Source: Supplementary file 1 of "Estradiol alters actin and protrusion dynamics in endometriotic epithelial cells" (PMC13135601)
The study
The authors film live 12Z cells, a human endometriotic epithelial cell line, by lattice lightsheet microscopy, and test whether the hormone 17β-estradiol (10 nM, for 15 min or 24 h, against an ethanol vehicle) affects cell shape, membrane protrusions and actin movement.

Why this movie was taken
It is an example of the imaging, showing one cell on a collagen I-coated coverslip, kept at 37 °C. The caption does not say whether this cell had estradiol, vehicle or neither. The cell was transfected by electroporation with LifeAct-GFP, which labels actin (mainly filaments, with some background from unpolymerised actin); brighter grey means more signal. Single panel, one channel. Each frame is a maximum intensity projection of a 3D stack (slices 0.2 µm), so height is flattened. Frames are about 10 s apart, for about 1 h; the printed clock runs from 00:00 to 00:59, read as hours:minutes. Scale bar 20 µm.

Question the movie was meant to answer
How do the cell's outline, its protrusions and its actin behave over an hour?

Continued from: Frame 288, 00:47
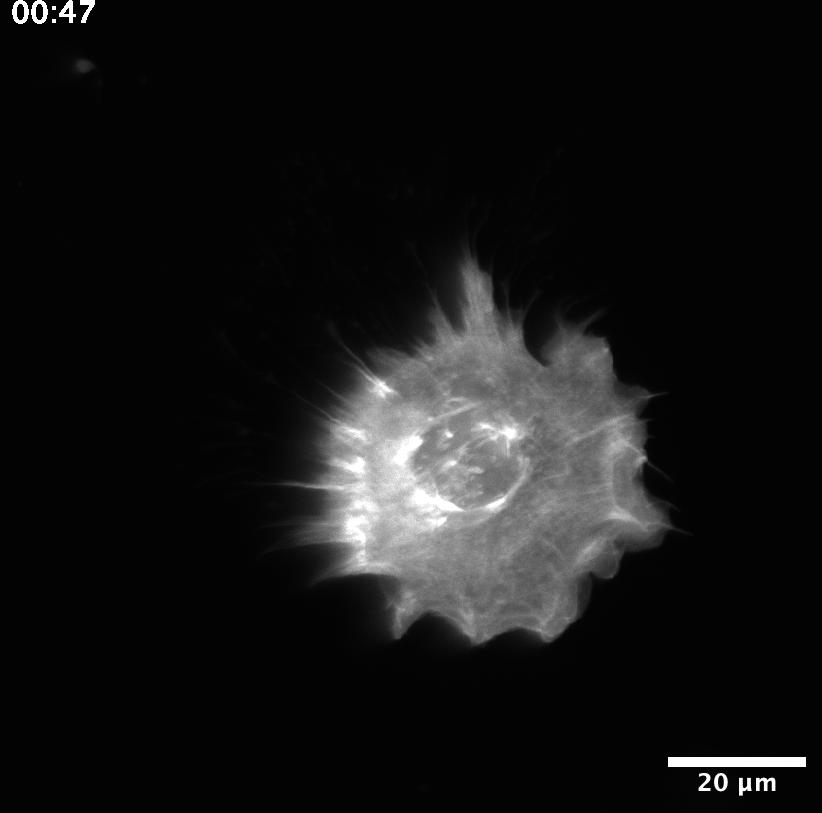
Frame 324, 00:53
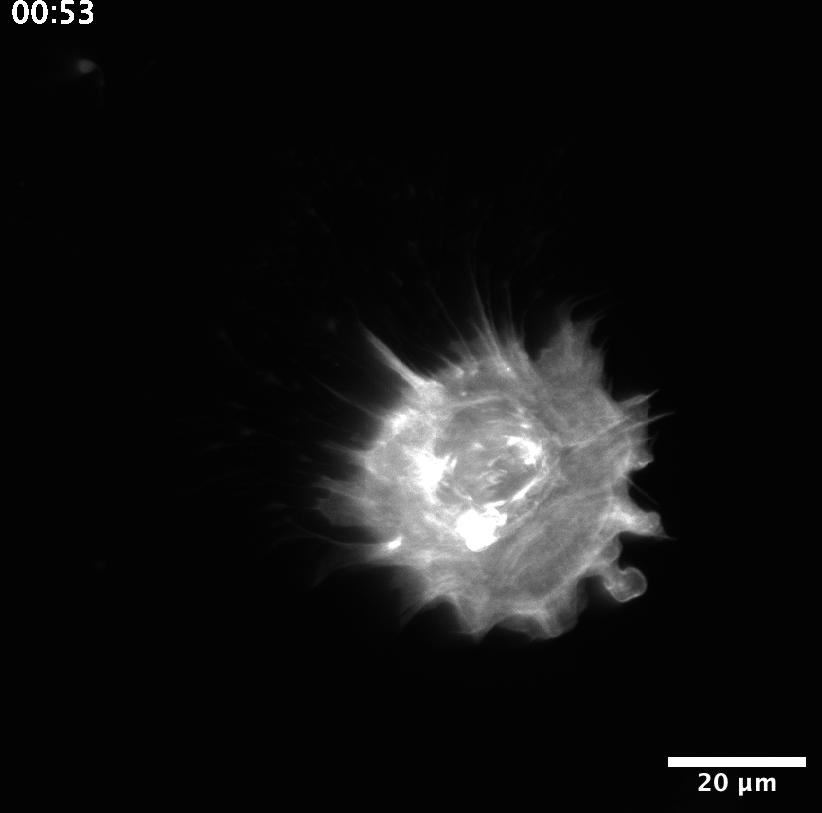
The cell withdraws its top and left while its right and lower-right margins stay within a micrometre or two of where they were, so it shrinks by about a sixth without a spreading front. The top finger retreats about 12 µm, leaving probable retraction fibres, while an upper-left process narrows to a straight, bright bundle that still seems anchored at its tip.

The bright patches at the left margin fade within a few micrometres of where they formed, as two dense actin masses grow against the nucleus, the lower one mostly between 00:47 and 00:51. Myosin-driven inward flow could gather this actin, but no patch can be followed into a mass, so local assembly is equally possible. A companion 3D rendering of this cell shows a rounded mound rising there, so the lower mass probably stands tall as well as dense. The nuclear area shifts about 3 µm further right and becomes rounder.

At lower right, an actin arc brightens a few micrometres behind the scalloped edge by 00:50, then fades as fine bundles appear parallel to the margin. From a small jagged flap there, a rounded, necked bulge about 5 µm wide swells within about 40 seconds between 00:52 and 00:53. It is LifeAct-poor and smooth while it grows; its rim then brightens once growth stops. That is the sequence described for blebs, in which pressure lifts the membrane and a cortex assembles afterwards (PMC3989058), so it is probably a bleb arising from a ruffle-like flap.

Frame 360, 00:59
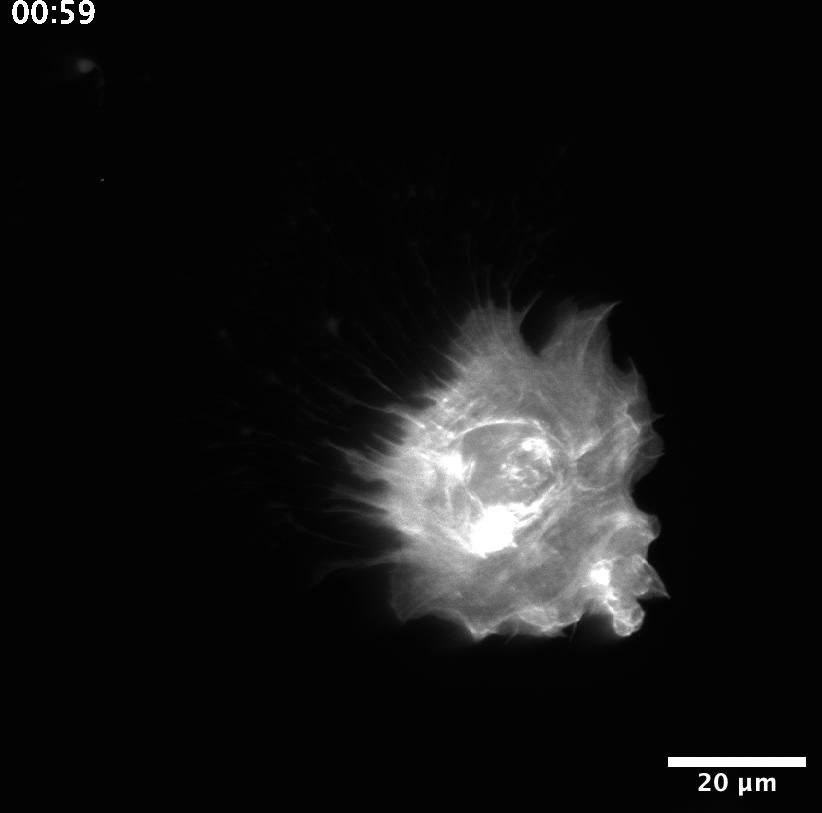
The cell resumes spreading at the top and along its right side while its left side keeps withdrawing, so the pause at the right was temporary and right-sided polarity returns. The upper-left process loses its hold and shortens by roughly 10 µm, mostly by 00:55, into bright actin knots that later fade. Beside it, a broad sheet fills between old spikes and advances about 4-6 µm, while lamellipodia also fill right-hand notches and the lower margin.

The rounded bulge does not retract as a simple bleb would. It stays about the same size until about 00:55 while its LifeAct signal climbs, then sprouts sheets and folds and grows into the foremost protrusion. A bleb that acquired an actin cortex and was then taken over by Arp2/3-driven ruffling would fit; other migrating cells can switch quickly between blebs and lamellipodia (PMC3989058). An actin ring within it tightens to about 2-3 µm by 00:57, then becomes a bright patch, perhaps a closing macropinocytic cup.

The nuclear area shifts another 2-3 µm rightward and narrows slightly as an arc brightens along its upper border; the lower actin mass persists.

Over the hour, the multipolar cell becomes more compact and moves toward the lower right, about 25 µm, through repeated local protrusion and retraction. Without a known treatment, this cannot show an estradiol effect.

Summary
This endometriotic epithelial cell grips collagen while actin polymerisation pushes its edge out and, probably, myosin II pulls it in. Local differences in grip would then decide which lobes survive. At 00:00 it is multipolar, about 70 µm across and 2,700 µm² in area. The upper-left lobe collapses by 00:03, and by 00:12 lamellipodia have built a broad right-hand sheet. That front retracts by 00:17, partly regrows by 00:21, slips back in places until 00:25, and is broadly continuous by 00:29, while the left side also loses and rebuilds lobes. From 00:29 to 00:43 protrusion passes between neighbouring sites, and bright actin patches appear over or under the nucleus. The left side then withdraws, mostly from 00:43 to 00:53, leaving long fibres, while dense actin gathers beside the nucleus. A bleb-like bulge swells at the lower right at 00:52 and becomes a ruffling protrusion. By 00:59 the cell body is roughly 50 µm across and 1,700 µm² in area, and the nuclear area and cell centre have each moved about 25 µm toward the lower right. Along that line the rear gave up about 35 µm while the front gained about 17 µm, so rear withdrawal contributed about twice as much as front advance.

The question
The movie answers this clearly for this cell's outline and partly for its protrusions and actin. The outline changes within minutes and goes from multipolar (00:00) to compact (00:59). Lobes are transient: they spread, often narrow, then collapse into knots, and many sites regrow (00:12, 00:29, 00:43). Actin brightens where edges shorten and ends concentrated beside the nucleus (00:59); mean LifeAct signal rises about 30% as area falls 37%, consistent with packing into a smaller cell. The movie does not resolve actin flow from assembly, because LifeAct-GFP reports local abundance, and the projection keeps only the brightest layer, so height and total actin are lost. LifeAct itself can alter actin and migration at high expression (PMC6397297). The movie shows no adhesions or myosin, so those roles are inferred. One cell of unstated treatment cannot show an estradiol effect.

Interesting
1. The rear retreats about twice as far as the front advances (00:00 versus 00:59). This could be rear-driven migration, or lopsided contraction, perhaps from light stress. The companion 3D rendering matches these frames and appears to run on past 00:59; there the lower-right protrusion lengthens while the rear stays nearly still, which favours continued migration over simple collapse. I am confident of the shift but not the cause. Longer tracking, lower light doses and partial myosin inhibition would help separate these.

2. A dense actin mass forms beside the nucleus as the rear withdraws (mostly built from 00:47 to 00:51, still present at 00:59). It could be packed contractile actin that pushes the nucleus, or new assembly. The 3D rendering shows a rounded mound at this place that rises and then partly sinks, so the mass is probably tall as well as dense, although a bright spot can look swollen in a rendered surface. The unprojected stacks, a volume marker, myosin labelling and photobleaching recovery would test this.

3. The retreating cell leaves long fibres, with faint spots where the cell used to be (00:43, 00:59). New sheets repeatedly filled between fibres, so these may keep anchored sites for regrowth; the spots may be fibre fragments or migrasomes. The regrowth is clear, but guidance and migrasomes are speculative. Laser-cutting fibres, and labelling paxillin and tetraspanin-4, would test both.

